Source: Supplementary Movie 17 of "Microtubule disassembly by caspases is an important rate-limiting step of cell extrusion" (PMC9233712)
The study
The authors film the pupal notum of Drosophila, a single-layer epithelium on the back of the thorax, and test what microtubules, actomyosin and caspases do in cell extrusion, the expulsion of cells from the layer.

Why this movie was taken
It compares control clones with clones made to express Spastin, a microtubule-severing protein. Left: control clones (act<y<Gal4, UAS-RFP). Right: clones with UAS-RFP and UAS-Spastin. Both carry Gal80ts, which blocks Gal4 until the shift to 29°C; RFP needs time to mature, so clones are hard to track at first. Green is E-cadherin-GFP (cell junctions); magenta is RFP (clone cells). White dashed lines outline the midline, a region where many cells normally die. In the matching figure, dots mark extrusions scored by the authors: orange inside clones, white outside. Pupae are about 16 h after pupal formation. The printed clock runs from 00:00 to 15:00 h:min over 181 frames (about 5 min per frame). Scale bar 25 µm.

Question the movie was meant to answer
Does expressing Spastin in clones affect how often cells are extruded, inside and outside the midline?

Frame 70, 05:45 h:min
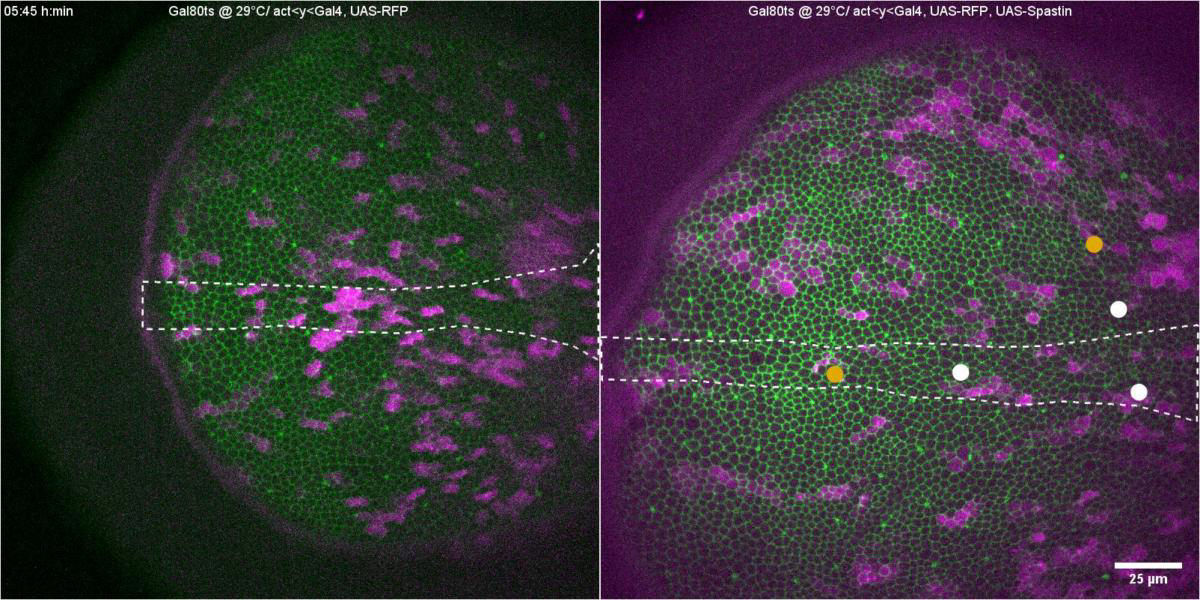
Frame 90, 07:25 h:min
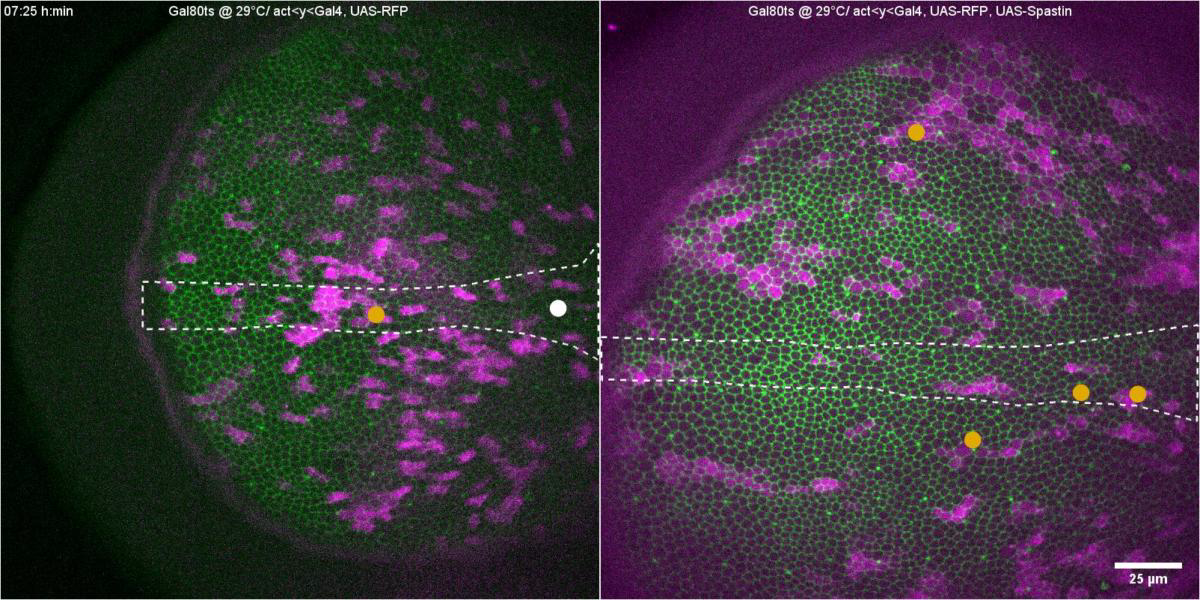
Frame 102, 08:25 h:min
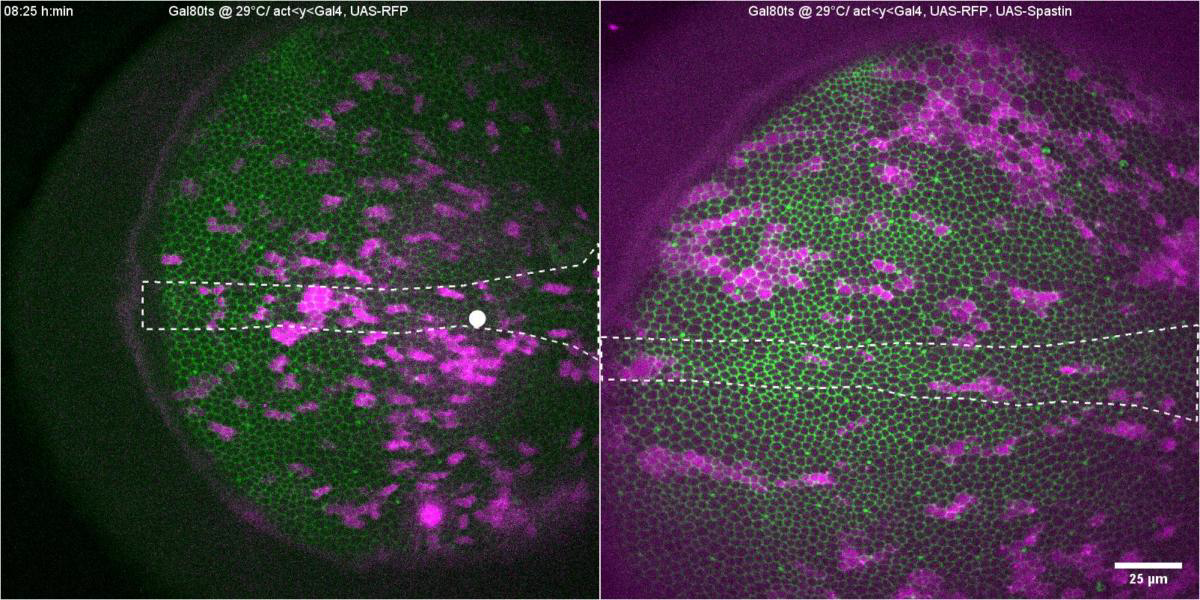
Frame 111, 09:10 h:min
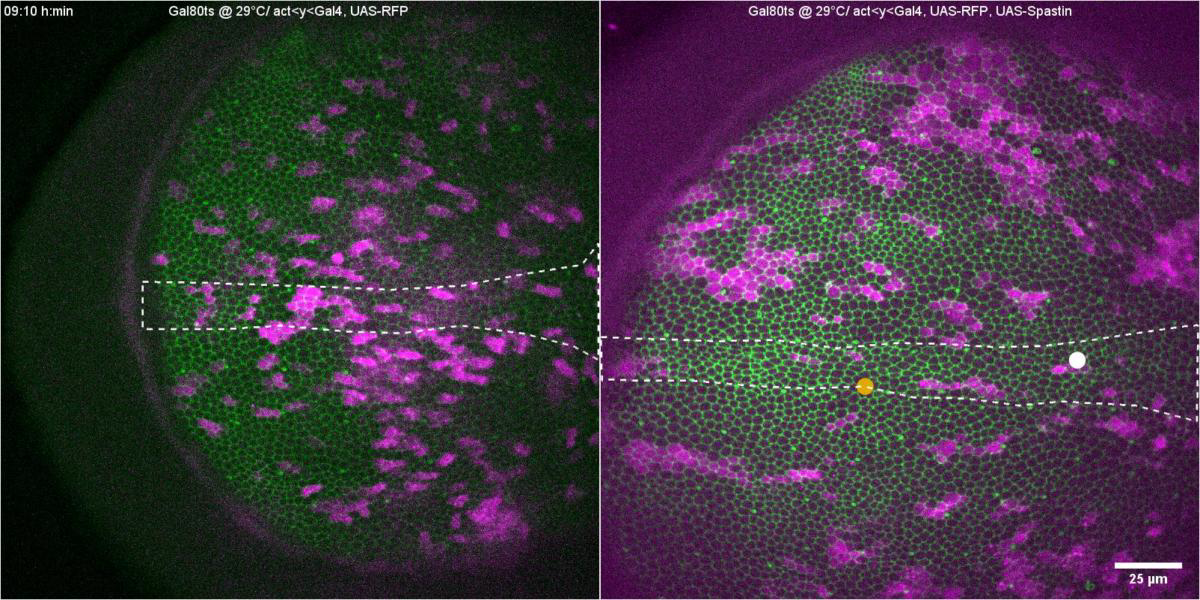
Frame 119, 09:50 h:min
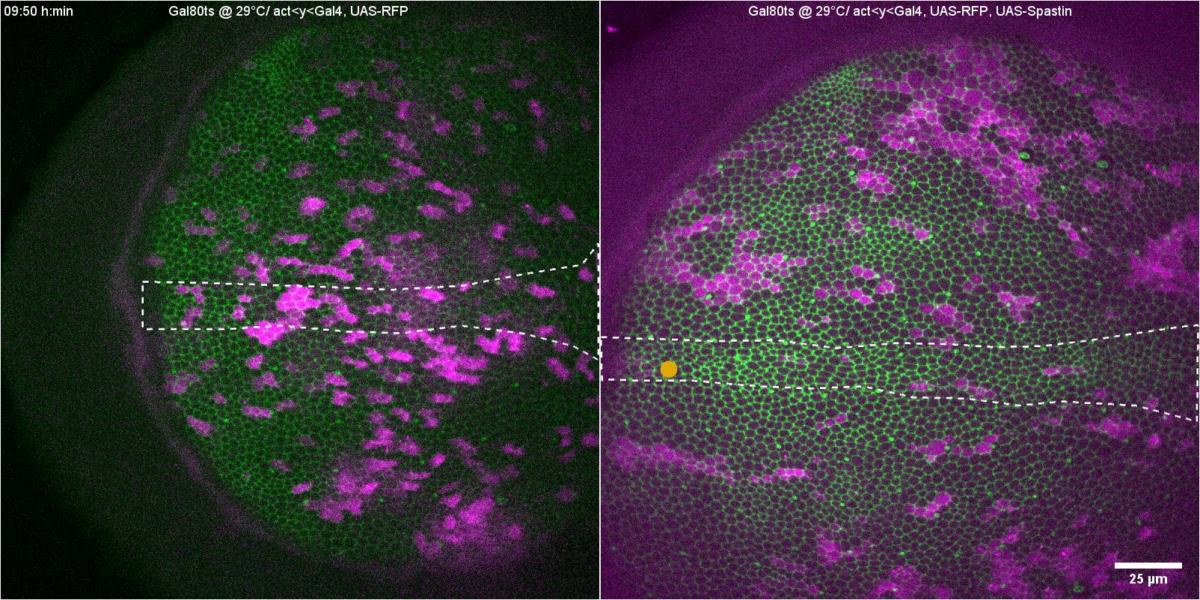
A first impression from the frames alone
Spastin cells seem to take two fates: small clones and margins are lost while cells inside large patches persist and stay broad. Seen: exits fall mainly in small clones, thin rows and at patch edges. Surroundings made mostly of clone cells give about 12% of late lateral exits although they hold about a third of the lateral clone area. Interior exits occur only occasionally (13:00, 14:00), and the large patch is still there at 15:00. A simple loss of apical support should affect interior cells equally. Inference: contact with microtubule-intact neighbours may help expel a Spastin cell (boundary tension, compression or competition), or interior cells may have become resistant. Known: endocycling polyploid Drosophila cells can be resistant to apoptosis, so failed division could create a protected, enlarged class.

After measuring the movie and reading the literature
No clear safe zone inside Spastin clones
Fly skin cells that cut their own microtubules seemed to be lost mainly from small clones and clone edges, but in this one pupa cells fully surrounded by like cells left about as often as expected for their place and time, and broad cells were not protected, while a modest sheltering effect of large patches cannot be excluded.

Spastin cuts microtubules, and cells expressing it leave the notum more often. The first reader saw losses mainly in small clones and clone margins while a large broad-celled patch survived, and proposed that wild-type neighbours help expel Spastin cells or that interior cells are resistant.

First, what speaks for the reader. When RFP level and apical area are adjusted, exits are fewer where more of the surroundings are clone, significantly so in most models. The decisive tests (uniform Spastin, junction ablation, DNA content) cannot be done from this movie, and only one Spastin pupa is shown.

What is there. The patch persists and its cells are broader. Only 6 of 83 or 14 of 104 lateral exits, depending on how a dot is assigned to a cell, lay in densely clonal surroundings. But these held 16-22% of clone cells at the times of exit, not a third, and the deficit is significant under one assignment only.

Matching frame and region, dense exits were 6 against 9.5 expected, or 14 against 10.2. Cells whose neighbours were all clone cells gave 12 against 10.5, or 22 against 12. A three-fold protection of enclosed cells would have given about 4. For dense surroundings, however, 6 exits fit both no effect and two-fold protection.

The RFP-adjusted result is hard to trust. RFP spills between neighbours and cells may concentrate it while constricting. Reading RFP 90 minutes before exit and comparing cells within 120 pixels, the patch effect falls to -0.94 +/- 0.68, or -0.51 +/- 0.66 after spill correction, and the neighbour effect to about zero. A simulation without any patch effect can produce the local -1.58, barely; it also predicts a rise with patch fraction alone that I do not see. So a modest sheltering effect stays open.

Resistance of broad cells is contradicted in this pupa: larger clone cells left more often. Interior exits are seen, such as a cell closing at frames 154-157, and the densest surroundings still lose 0.6-1.4% per hour, against about 0.2% for control clone cells. Broadness is partly regional, as the area starts broad. Supplementary Fig. 7a shows one large clone depleted of microtubules throughout its interior apart from an RFP-low cell.

The source paper gives pooled rates only. Greater loss of small clones is known for misspecified wing-disc cells (PMC5282066), and regional sensitivity to caspases in this tissue (PMC13687027). Two distinct fates are not established; numbers at risk, region and time explain most of the picture, with cause untested.

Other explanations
1. Wild-type contact or small patch size promotes loss (boundary tension, compression, competition): about 0.2. For: crude densest-bin deficit by point (6/83, p=0.01); RFP-adjusted patch models. Against: only-clone-neighbour exits 12 vs 10.5 or 22 vs 12; within 120 px without RFP, neighbour fraction +0.13 +/- 0.46 (point) and +0.97 +/- 0.42 (brightest, biased upward); in the midline the rate rises with clone fraction (2.9, 6.4, 7.7 %/h).
2. Broad or interior cells are resistant, for instance polyploid: about 0.05. For: clone cells in dense places are broader. Against: larger area goes with MORE exits, log-area beta +0.70 +/- 0.27 or above in the -90 min models. DNA content not measured.
3. Missed exits in dim, dense areas: about 0.05 as main cause. For: top and right edges blurred. Against: interior exits were scored.
4. Interior cells keep microtubules: about 0.05. For: a referee notes incomplete Spastin action. Against: Supplementary Fig. 7a shows one large clone depleted through its interior except an arrowed RFP-low cell. Not testable here.

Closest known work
Nearest: PMC5282066 (opened, matching passages). Wing discs: clones of up to six misspecified cells have more apoptosis than larger ones, through contractile interfaces. Same: small clones lost more. Differs: fate misspecification, disc, mechanism tested. Left as new: only whether microtubule loss also does this, which this movie does not establish.
PMC13687027 (opened, matching passages): notum domains of high and low caspase sensitivity. Same tissue; supports region as confounder; no Spastin.
PMC10357031 (opened, keyword search found no match; abstract): elimination of misspecified clones independent of interfacial Myosin II.
PMC4161308, PMC11398662 (abstracts only): endocycling fly cells resist apoptosis; ploidy unknown here.
PMC9233712 (source, opened): pooled rates.

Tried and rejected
- RFP cut-offs 12, 18, 28: densest-bin deficit stays with point lookup (0.55-0.60 %/h), shrinks or vanishes with brightest-cell lookup.
- Frame-matched patch fraction alone: -0.58 +/- 0.52 (point), -0.76 +/- 0.47 (brightest); with area -1.20 +/- 0.55 and -1.17 +/- 0.49 (both against my reading); within 120 px with area -0.68 +/- 0.60 and -0.38 +/- 0.54.
- RFP plus area, neighbour fraction: -1.26 +/- 0.50 and -1.67 +/- 0.45; within 120 px -0.76 +/- 0.51 and -0.91 +/- 0.47. At -90 min without distance matching: patch fraction -1.83 +/- 0.62, or -1.42 +/- 0.59 spill-corrected; also against my reading.
- Spill-corrected at -30 min within 120 px: patch fraction -1.20 +/- 0.61 (point), -1.61 +/- 0.56 (brightest). The spill estimate may be too small or too large.
- Region matching may overmatch, since patch and region partly coincide.
- Checks gave no output; a check stopped early and was corrected; some standard errors of 1.0 in a check were failed fits, replaced in a check.
- Limits: author-scored dots, automatic uncurated segmentation, template-matched back-tracking.

